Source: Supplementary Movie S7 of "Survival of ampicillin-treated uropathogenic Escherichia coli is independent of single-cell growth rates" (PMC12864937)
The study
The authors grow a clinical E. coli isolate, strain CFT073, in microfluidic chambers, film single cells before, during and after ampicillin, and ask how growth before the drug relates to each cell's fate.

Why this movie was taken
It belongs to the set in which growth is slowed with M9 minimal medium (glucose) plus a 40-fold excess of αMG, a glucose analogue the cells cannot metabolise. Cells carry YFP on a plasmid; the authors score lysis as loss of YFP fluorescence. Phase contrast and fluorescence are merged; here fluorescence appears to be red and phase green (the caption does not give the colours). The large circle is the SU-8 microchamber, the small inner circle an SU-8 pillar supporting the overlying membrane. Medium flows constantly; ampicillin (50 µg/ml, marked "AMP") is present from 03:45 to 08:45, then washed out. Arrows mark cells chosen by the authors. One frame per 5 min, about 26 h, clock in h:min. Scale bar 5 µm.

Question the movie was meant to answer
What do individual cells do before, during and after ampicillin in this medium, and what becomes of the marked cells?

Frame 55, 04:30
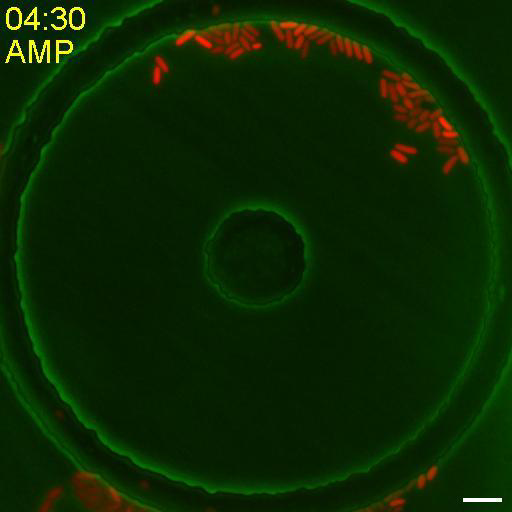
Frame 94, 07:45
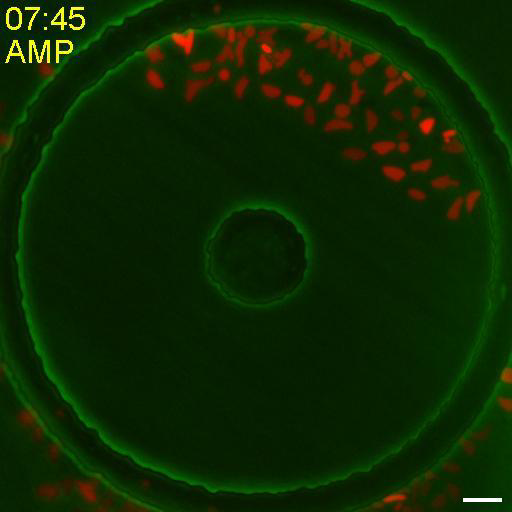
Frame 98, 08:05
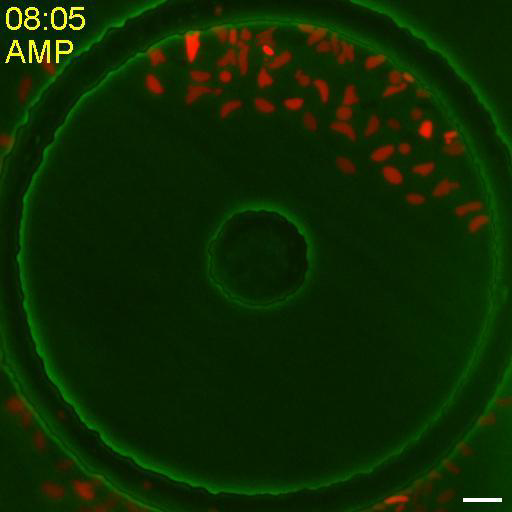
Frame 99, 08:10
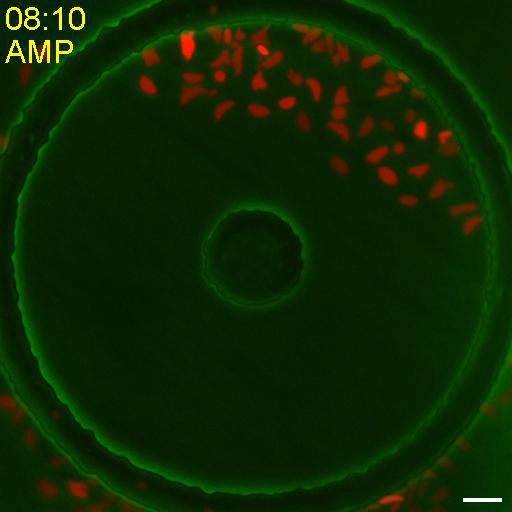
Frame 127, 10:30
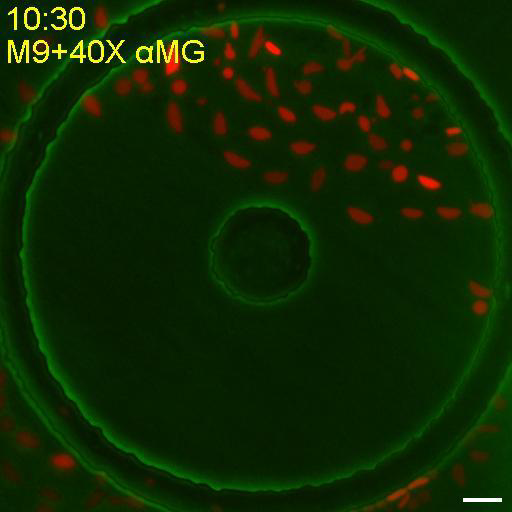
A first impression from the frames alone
Most cells lose rod shape but keep cytoplasmic YFP: mass conversion to wall-damaged forms, without mass lysis, in a medium meant only to slow growth. Seen: cells are mostly rods at 04:30. By 06:40 few normal rods remain, yet roughly fifty to sixty YFP bodies persist at 10:30 and only isolated losses are seen. Known: β-lactam spheroplasts normally survive only with osmotic support. Inference: αMG may act as an osmoprotectant as well as a growth brake. A 40-fold excess over a common 0.4% (about 22 mM) glucose would be near 0.9 M, but the glucose concentration is not given. If so, survival here cannot be credited to slow growth alone.

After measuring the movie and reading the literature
A growth-slowing sugar may also cushion wall-damaged bacteria
In three movies of E. coli slowed with a large excess of a sugar, ampicillin mostly deformed the cells and caused less bursting than in three movies without it; whether the sugar's osmotic effect is part of the reason has not been tested.

The deciding test is missing: nobody measured osmolality or tried an inert solute at equal osmolarity, so osmotic protection is inferred, not shown.

What happens. When ampicillin reaches these slow-growing E. coli, the cells in this chamber do not burst as a population. Over about three hours rods become triangles, branches, spindles and spheres, and the fluorescent cytoplasm stays inside. YFP area doubles, then holds flat: 0.99 of peak at drug end, 0.96 at 10:30. Ghosts become commoner later, so lysis is delayed rather than abolished.

Is it the medium? In three of three plain M9 movies the same measure drops to 0.47, 0.41 and 0.23, with fields of ghosts. In αMG, two of three show no fall by drug end (S7, S9) and one falls to 0.72 (S11); S9 then falls to 0.72 after washout. Bulged and amoeboid bodies also occur in M9, so what differs is how many damaged cells avoid bursting.

What the paper says. It shows this experiment in Fig. 3b, plots slower lysis in Fig. 3c, and describes L-form or amoeboid shapes. Its pooled loss by 5 h, about a third, is larger than this chamber suggests. I found no treatment of αMG as an osmolyte. Methods give 80 g/l, which I calculate as 0.41 M, not 0.9 M. That is near the 0.5 M sucrose of a medium in which UTI E. coli survive as L-forms, whereas all lysed without osmoprotection.

Can slow growth alone explain it? Perhaps not. Doubling differs only about twofold in the device, and within each medium growth rate hardly predicts lysis. Non-growing cells mostly lysed in M9 (71.4%) but mostly survived in αMG (74.3%). Against this, about 89% of those M9 lysers had begun growing during ampicillin, so that comparison is not at equal growth throughout.

Is protection osmotic? Plausible, about even odds. αMG may act through sugar-phosphate stress, altered expression or smaller cells instead. Batch αMG survivors form colonies on LB about as well as liquid recovery predicts, so true survivors need not depend on osmotic support.

Verdict. Observation confirmed for this chamber and repeated, with one weaker case. Interpretation partly supported, corrected in number: a new case of a known effect, useful as a possible confounder when αMG is used as a pure growth brake. The authors' within-medium claim about single-cell growth rates is not affected; the between-media comparison may be.

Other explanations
(a) Slow growth alone: later lysis. For: slower growth, lower mean lysis rate, lysis continues after washout; most non-growing M9 lysers had woken first. Against: weak within-medium correlation; incomplete collapse on doublings. About 0.3 as sole cause.
(b) Non-osmotic αMG physiology: sugar-phosphate stress from PTS uptake (established knowledge, untested here), higher RpoS and tolC expression, smaller cells. ΔrpoS kill kinetics are unchanged, against RpoS; tolC has no single-cell link to fate, though a population shift could matter. Cannot be separated from osmotic support with these data. About 0.2 as main cause.
(c) Chamber confinement supports damaged cells (authors mention it). Same device in M9, so it does not explain the difference.
(d) Display, saturation, or YFP synthesis hiding losses. The same measure finds large falls in 3 of 3 M9 movies; can hide some losses in S7. About 0.05.

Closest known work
Nearest opened: PMC6763468 (passages): UTI E. coli in phosphomycin bulge and all lyse within 2.5 h without osmoprotection, but become L-forms with it (0.5 M sucrose medium) and revert after washout. Same principle; differs in antibiotic, strain and solute, and osmoprotection is deliberate.
PMC9603335 (opened, passages): pathogenic E. coli become L-forms in meropenem in osmoprotective medium; walled controls are inhibited in non-osmoprotective medium. Same principle; not ampicillin or αMG.
PMC12864937 (source, read in large part): reports shape change and slower lysis in αMG; does not raise added osmolarity in the parts read.
Seen in search only, not opened: PMC8372035 (single-cell β-lactam lysis and turgor; possibly closer than any opened), PMC6200984 (high osmolarity and E. coli size), PMC10333910 (filamentation, lysis and growth-killing correlation).
Left as new: only the point that 40X αMG, used as a growth brake, adds about 0.41 M solute and so may confound growth rate with osmotic support. Search was limited to ten or fewer queries.

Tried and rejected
Counting packed rods at drug start: segmentation merges them, so counts and aspect ratios there were discarded and YFP area used. Phase ghost counting at frame 127: too compressed. 0.9 M αMG: rejected, Methods give about 0.41 M. 'Shape change is specific to αMG': rejected, M9 movies hold such bodies. 'Without mass lysis' as a general claim: narrowed to S7 and S9 up to drug end; S11 and pooled data show about a third lost. Non-growing cells as a clean equal-growth test: rejected, most M9 lysers woke during drug. S6 has a single zero at +310 min, a failed background threshold, ignored.

